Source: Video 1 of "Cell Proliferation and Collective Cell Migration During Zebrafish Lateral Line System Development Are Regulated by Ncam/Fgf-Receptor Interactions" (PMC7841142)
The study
The authors use morpholino knockdowns in zebrafish embryos to test whether the two Ncam1 paralogs, Ncam1a and Ncam1b, and the receptor Fgfr1a have roles in the development of the posterior lateral line, a sensory system along the side of the body that arises from a group of cells called the primordium (PrimI).

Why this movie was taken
It is the wild-type reference, labelled "Sibling", for comparison with morpholino-injected embryos. A living, anaesthetised Tg(ClaudinB::lynGFP) embryo is embedded in agarose; the single greyscale channel shows the GFP, a membrane-targeted form used here to view the lateral line. Single panel, 10x magnification, filming from 28 hours post fertilization, one image every 15 min. The printed clock (read as h:min) runs from 00:00 to 13:45. Scale bar 100 µm in the first frame. An arrowhead labels PrimI; the arrows carry no printed explanation.

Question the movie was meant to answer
How do the primordium and other GFP-labelled lateral line structures behave over time in an unmanipulated embryo?

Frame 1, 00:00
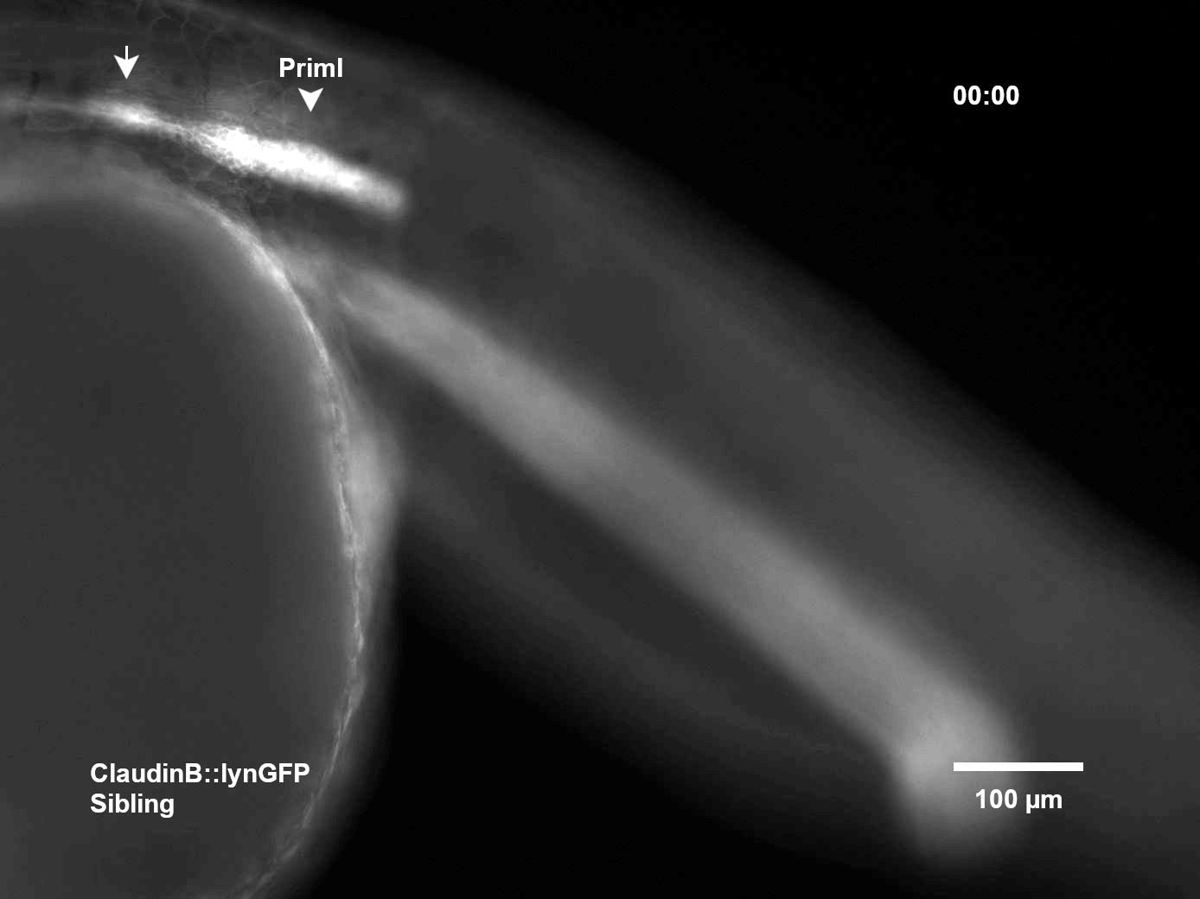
The posterior lateral line is being laid down by PrimI, a cohesive group of roughly a hundred cells that migrates beneath the skin from near the ear to the tail tip. In earlier work, leading cells follow Cxcl12a along the horizontal myoseptum through Cxcr4b, while trailing Ackr3b (Cxcr7b) removes the chemokine, so the group makes its own gradient. Wnt signalling keeps the front proliferative. Fgf signalling, partly through Fgfr1a, organises cells behind it into epithelial rosettes, which are deposited as proneuromasts linked by a thread of interneuromast cells. Sensory axons and glia travel with the primordium. Ncam1 mediates cell–cell adhesion and can engage Fgf receptors in other systems, so its loss could affect cohesion, migration or deposition; this sibling sets the normal pattern.

At 28 hpf PrimI is already elongated and on the trunk, dorsal to the rear of the yolk ball, with its tapered front pointing tailward. Its packed membranes concentrate lynGFP. Behind it, a thin strand connects to a compact cluster under the arrow, probably the first proneuromast being deposited. Ahead, the flank has no comparable lateral line cells. The broad, defocused band bending ventrally is probably the pronephric duct reaching the cloaca; skin cell outlines are also labelled.

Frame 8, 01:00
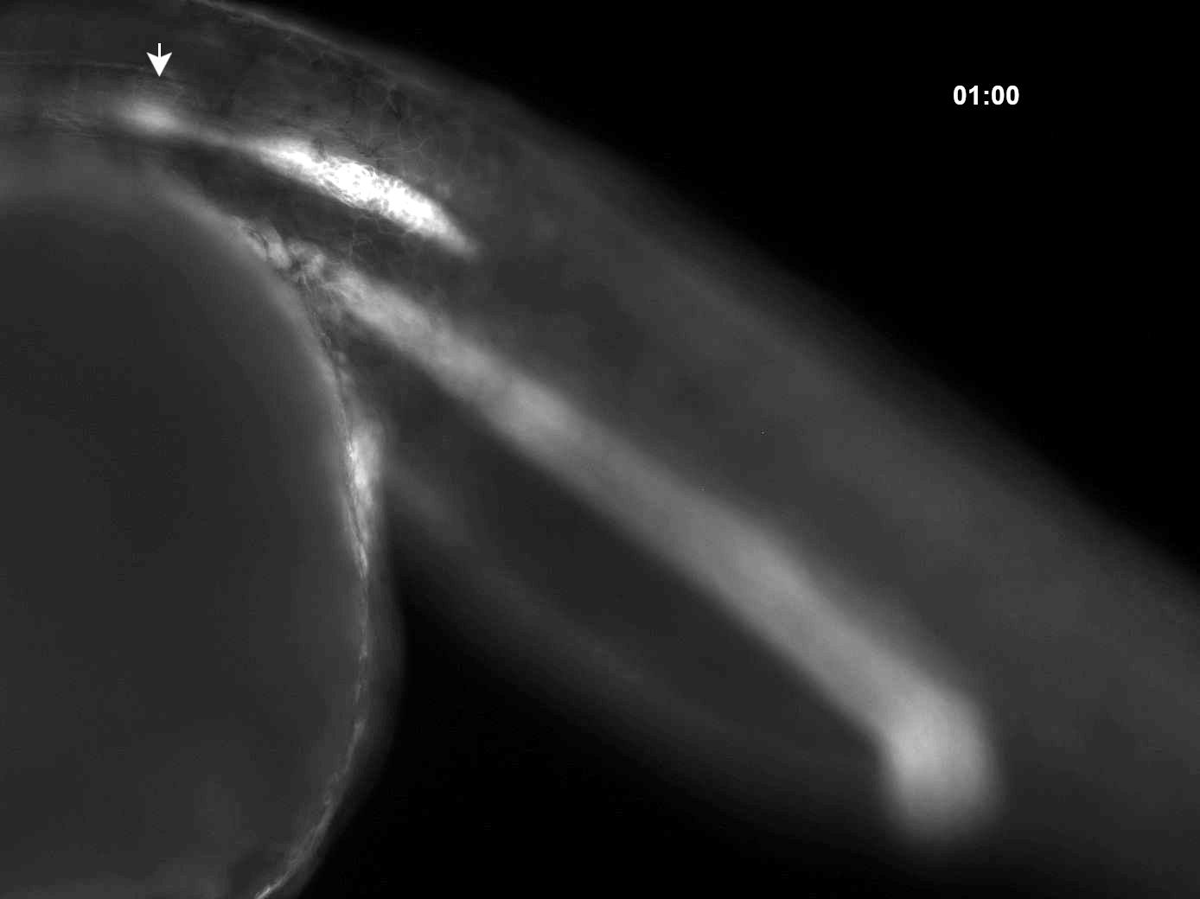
PrimI migrates tailward as one cohesive tissue. Its leading edge advances about 60-65 µm across the view in this hour, but the flank beside it drifts headward meanwhile, so PrimI gains roughly 85-90 µm/h on the tissue it crawls along. That is close to the roughly 80 µm/h reported for wild-type primordia (PMC11459259). The advance is steady from one interval to the next, and no cells visibly leave the group, so adhesion and traction appear balanced across it. The lynGFP-labelled membranes form a tight mesh in the trailing two-thirds, where rosettes would be expected, although single rosettes are not resolved here.

The cluster under the arrow moves tailward too, but less than half as far past the flank, so the strand joining it to PrimI stretches from roughly 50 to 80 µm. This supports deposition: the cluster is probably slowing as it loses chemokine-driven motility, and the strand probably consists of future interneuromast cells. Sharper membranes where the presumed duct meets the yolk mainly reflect a shift in focus.

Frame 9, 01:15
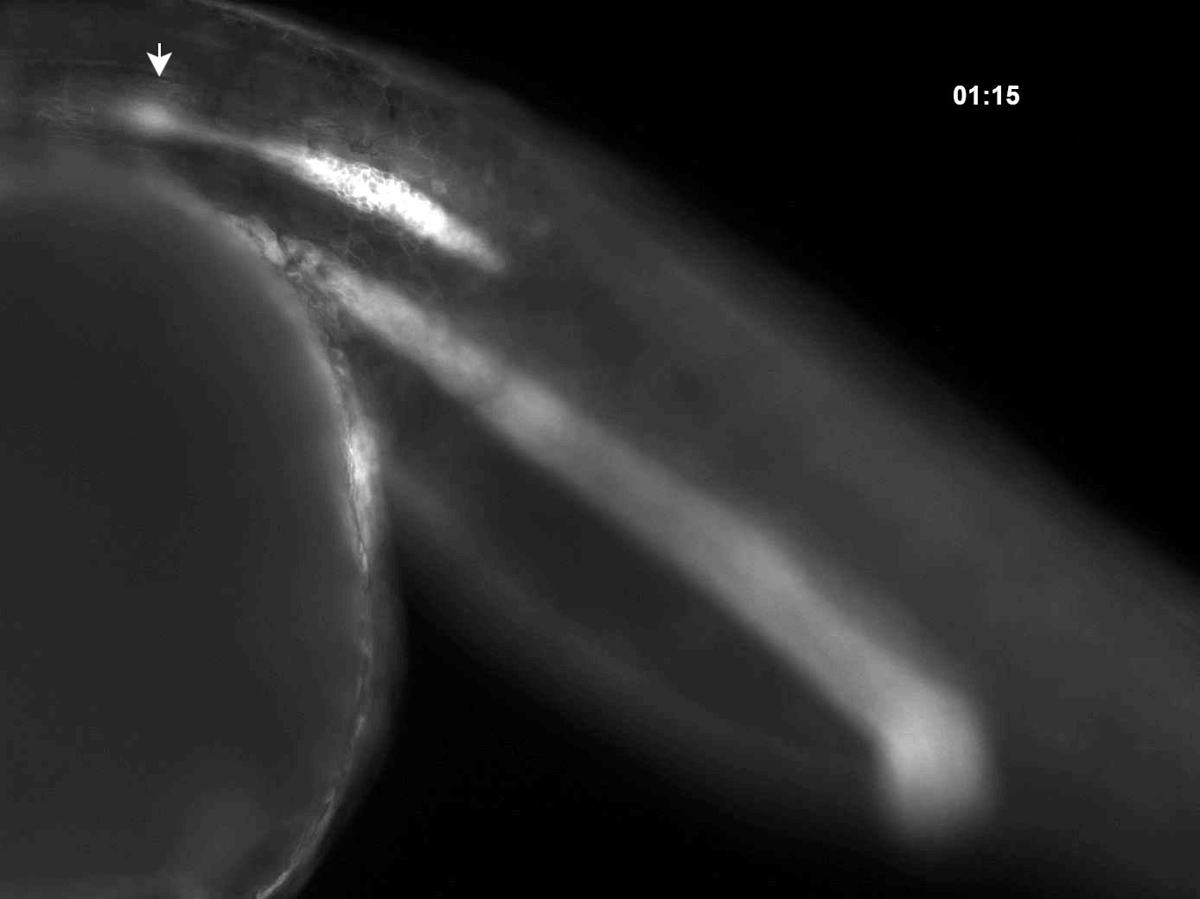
PrimI keeps moving tailward as one cohesive tissue. Its tapered front advances roughly 20-25 µm past nearby dark, branched cells, probably melanophores, which matches its earlier pace. Its membrane mesh moves along nearly as far, so the leaders are not visibly pulling away from the cells behind them in this interval.

The cluster under the arrow has slowed almost to a stop: it gains at most about 5 µm on the flank beside it. This strengthens the reading that it is being deposited, probably because its cells have lost effective chemokine-driven traction and are becoming anchored to the flank. The connecting strand lengthens without breaking, and the rear of PrimI narrows smoothly into it. The rear is probably feeding cells into the future interneuromast chain, although stretching of existing cells could also contribute.

Cell outlines look crisper in the trailing half, largely from focus, so they do not show that new rosettes have formed.

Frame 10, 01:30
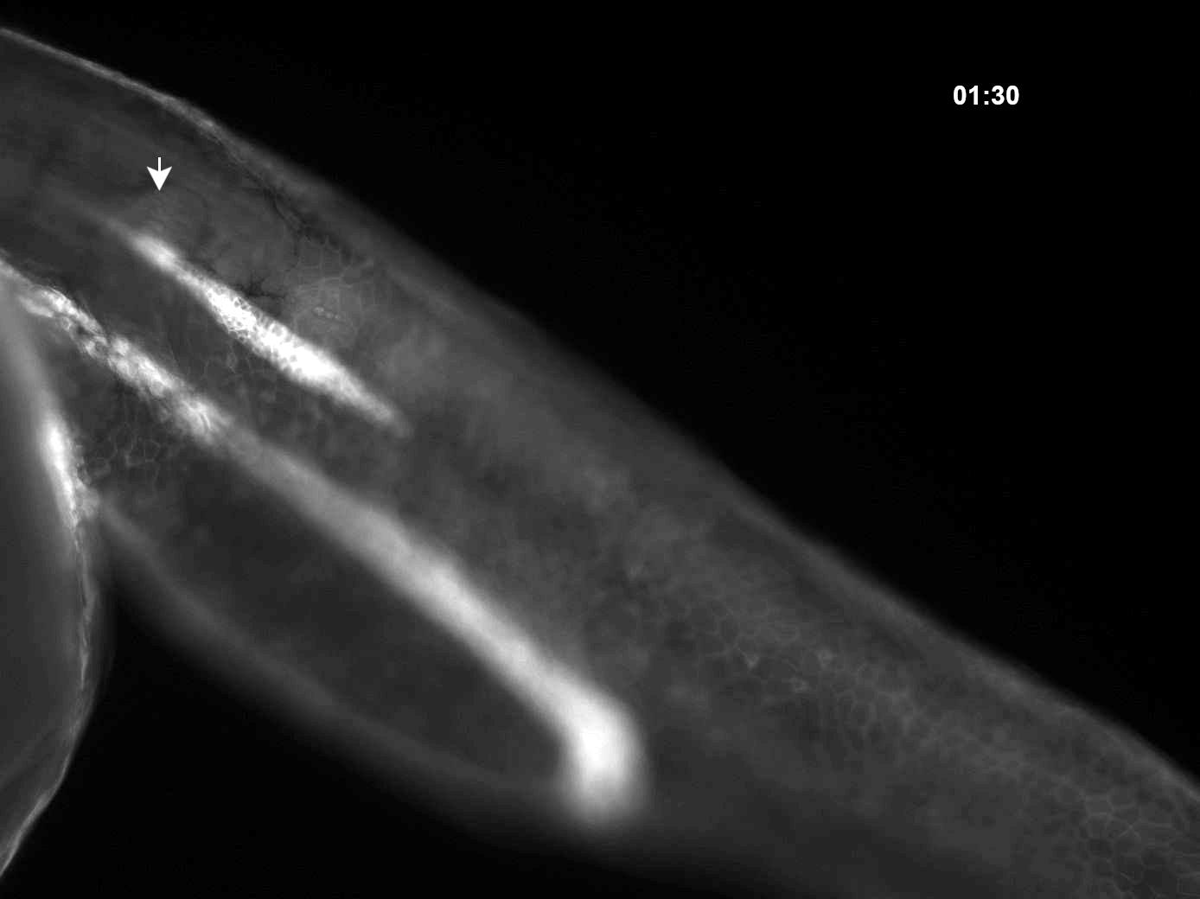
PrimI is probably depositing a second proneuromast, but more time seems to have passed than the clock shows. The view has been re-centred toward the tail. Relative to the yolk and the presumed cloaca, PrimI lies roughly 200 µm further along, about its own length. At its earlier pace that would take two to two and a half hours, so an unrecorded gap is more likely than a burst of speed. A switch to another sibling embryo cannot be excluded.

The compact cluster now under the arrow sits close to where PrimI's front was before, so it cannot be the nearly stationary first cluster, which would now lie outside the view. A short strand links it to PrimI, and a faint thread continues headward, as expected for interneuromast cells.

PrimI is about as long as before, with a cell mesh at the rear and a tapered front. If it has given up a cluster, division has probably helped replace the lost cells, although stretching could also preserve its length and no divisions are resolved. The start of this shedding was not captured.

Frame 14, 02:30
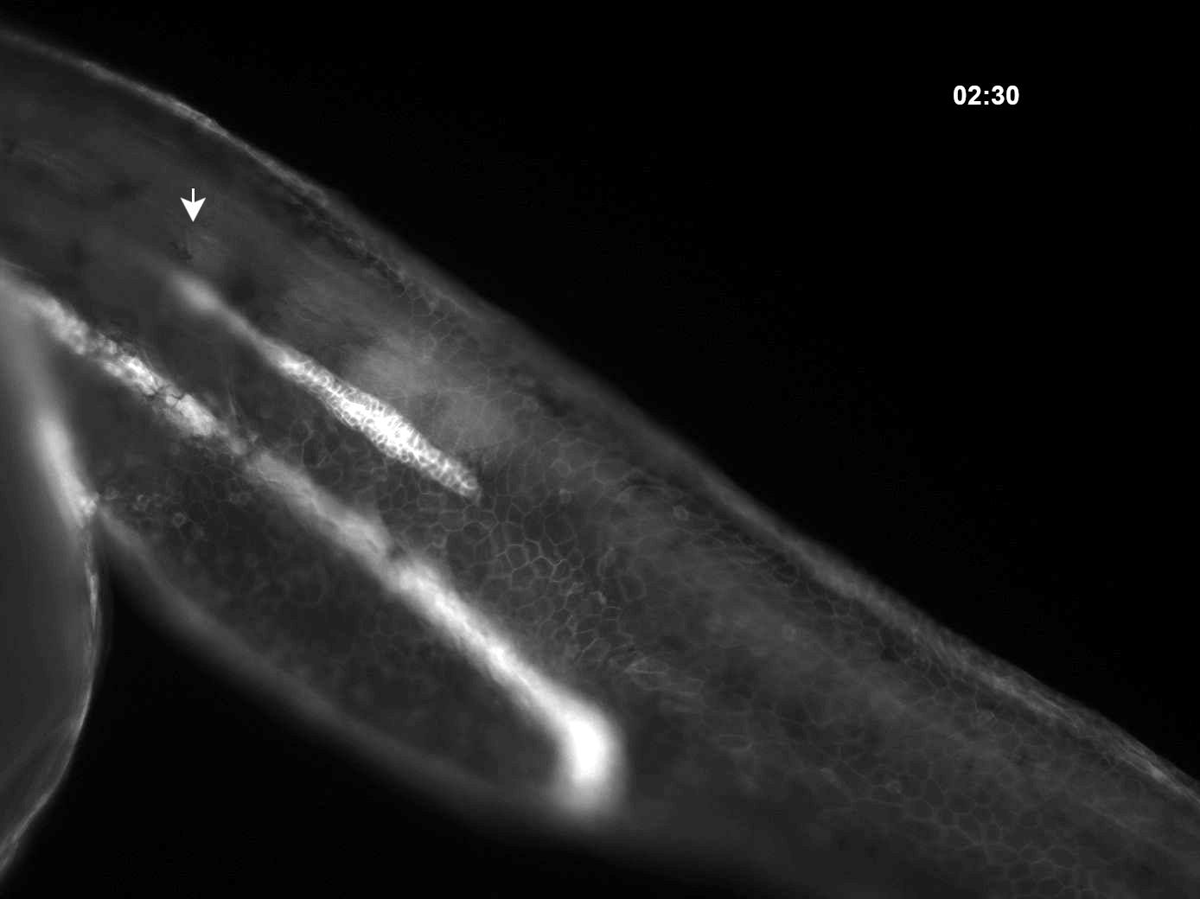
PrimI keeps migrating tailward as a cohesive tissue while it lays down the second cluster. Its front advances about 75-85 µm past the skin beside it in this hour, close to its pace before the view jump, which supports an unrecorded gap there rather than a burst of speed.

The arrowed cluster also creeps tailward, but only about half as far, so the neck joining it to PrimI draws out without breaking. This repeats the slowing of the first cluster: the cells have probably lost effective chemokine-driven traction but are still partly carried along through their adhesions to PrimI. The cluster's softer look here is defocus, not loss of ClaudinB-driven GFP.

Membrane outlines now resolve right to PrimI's tip because the focal plane has shifted, showing that the leaders are tightly packed too. PrimI keeps roughly its length, so pull from the leaders is not simply stretching it.

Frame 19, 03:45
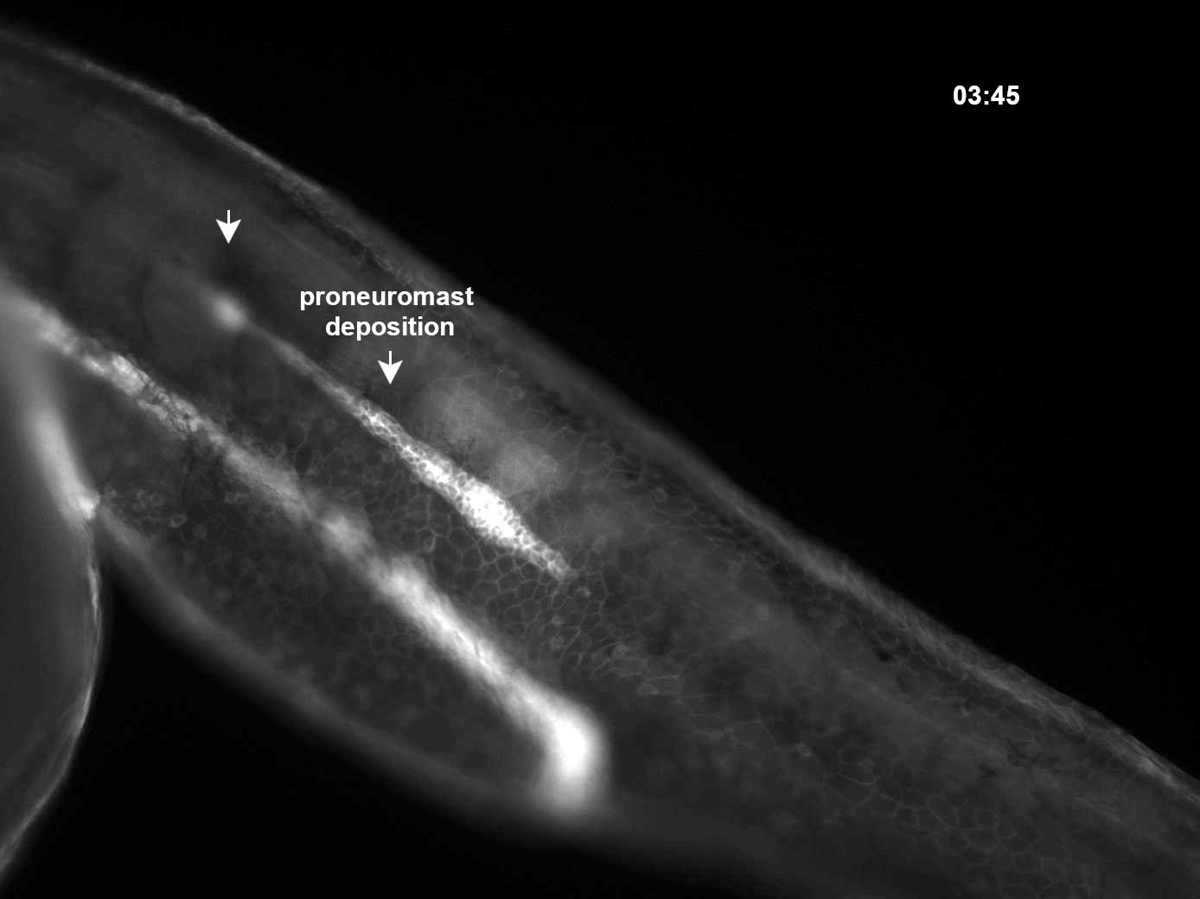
PrimI has begun shedding its next proneuromast while still migrating. Its front advances about half its own length in 75 minutes, at a fairly steady pace of roughly 80 µm/h, much as before. Its rear cells increasingly lag: a slender group with resolved membranes now trails the broader body across a narrowing that becomes clear from about 03:15. The authors mark this rear group as proneuromast deposition. Because it remains continuous with PrimI, separation has started but is not complete.

The rear cells have probably lost Wnt activity and chemokine-driven motility, while Fgf-dependent epithelial organisation keeps them together as a unit; these signals are not visible here.

The earlier arrowed cluster covers only about a third of PrimI's distance and slows over the interval, supporting gradual settling after adhesive towing weakens. It looks rounder, consistent with compaction, though defocus limits that reading. The strand ahead of it lengthens and thins without breaking, so stretching or rearrangement of future interneuromast cells probably contributes alongside cells supplied by PrimI.

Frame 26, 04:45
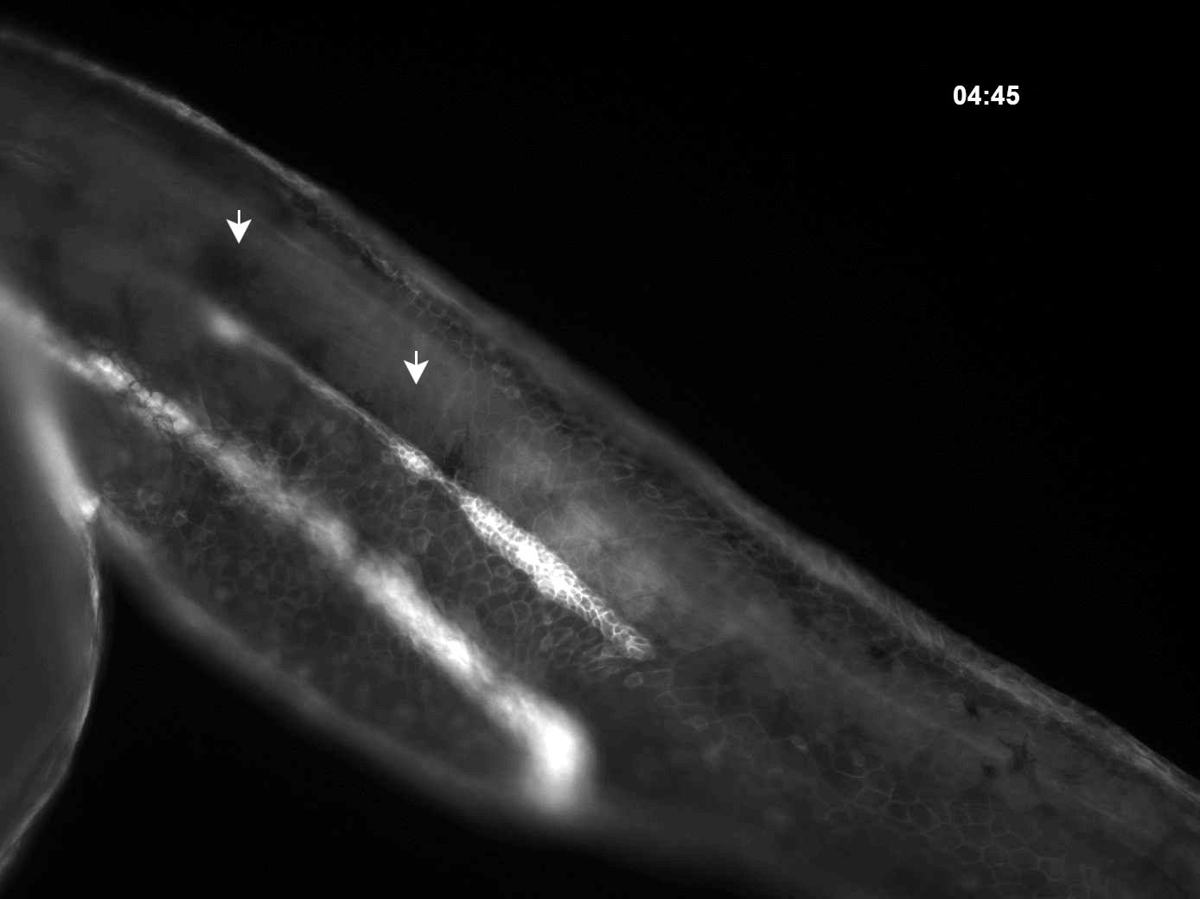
PrimI has all but shed its newest proneuromast, which lags as a compact cluster joined to the migrating tissue only by a thin neck. PrimI advances steadily by nearly half its length in this hour, while the cluster covers only about half that distance. The narrowing is already distinct at 04:00 and becomes a few-cell-wide bridge by 04:30, so separation is gradual rather than an abrupt detachment. The cluster's continued creep suggests that cell–cell adhesions still transmit some pull from PrimI, although its own residual motility could also contribute.

As it lags, the cluster becomes shorter and more compact, probably because rosette-forming cells hold together while those between it and PrimI stretch and rearrange into future interneuromast cells. The older cluster barely moves once small embryo drift is considered, so it has probably settled, and the strand behind the new cluster thins but stays continuous. PrimI keeps its dense mesh and tapered front, showing that shedding its rear need not halt or disrupt collective migration.

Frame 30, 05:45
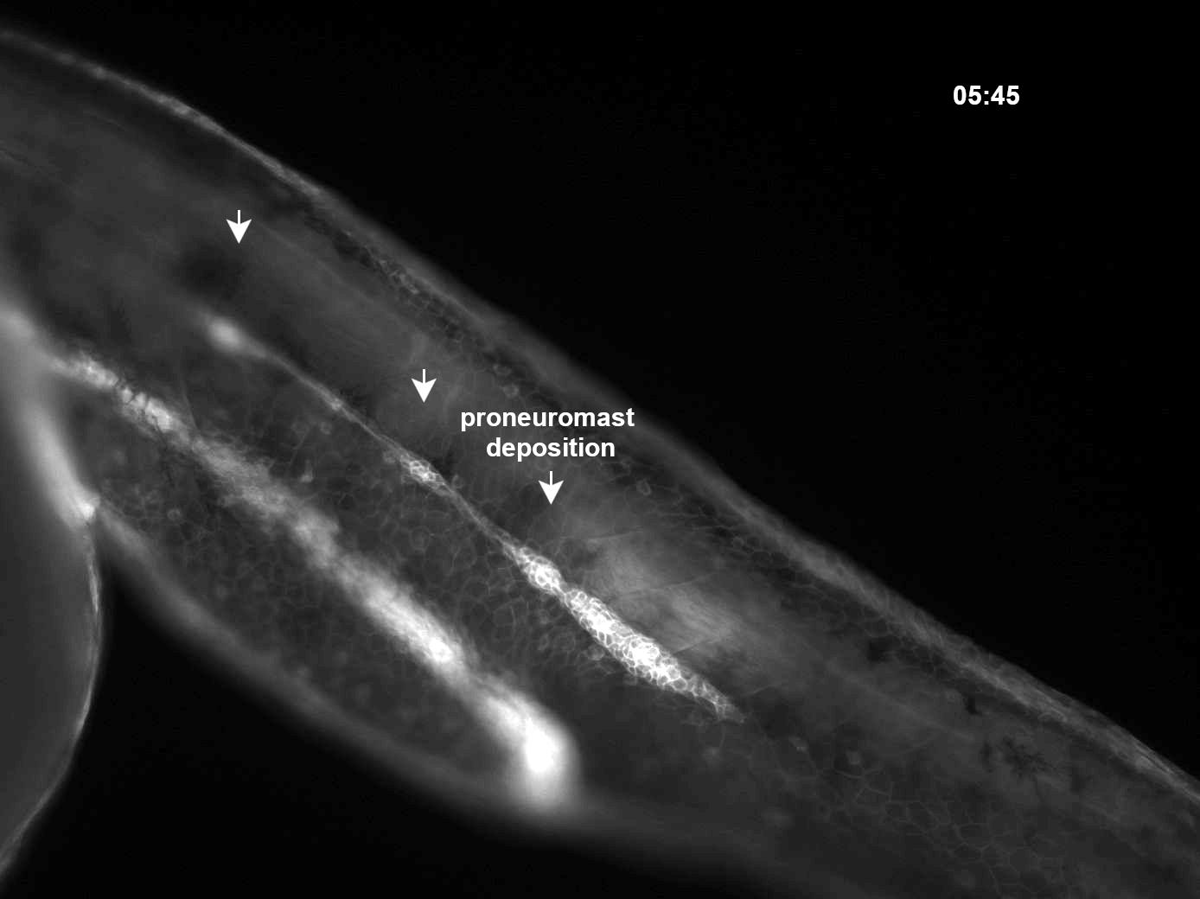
PrimI has begun shedding another proneuromast soon after the last one settled, so deposition is repeating while the tissue migrates. Its front advances steadily by a little under half its length, but its rear covers only about two-thirds of that distance. The tissue first lengthens gradually. By 05:45 a clear waist separates a compact rear group, which the authors mark as proneuromast deposition, although the two remain broadly joined. The previous group began to separate at about 03:15, so this cycle took roughly two and a half hours. Each cycle probably reflects rear cells leaving the Wnt-active zone as Fgf-dependent rosettes mature, signals not visible here.

The previous cluster has almost stopped. The bridge to PrimI more than doubles in length without breaking, so it no longer tows the cluster appreciably; attachment to the flank now probably outweighs that pull. The body ahead of the waist is somewhat shorter than PrimI was an hour ago, suggesting that cell division has not fully offset this shedding.

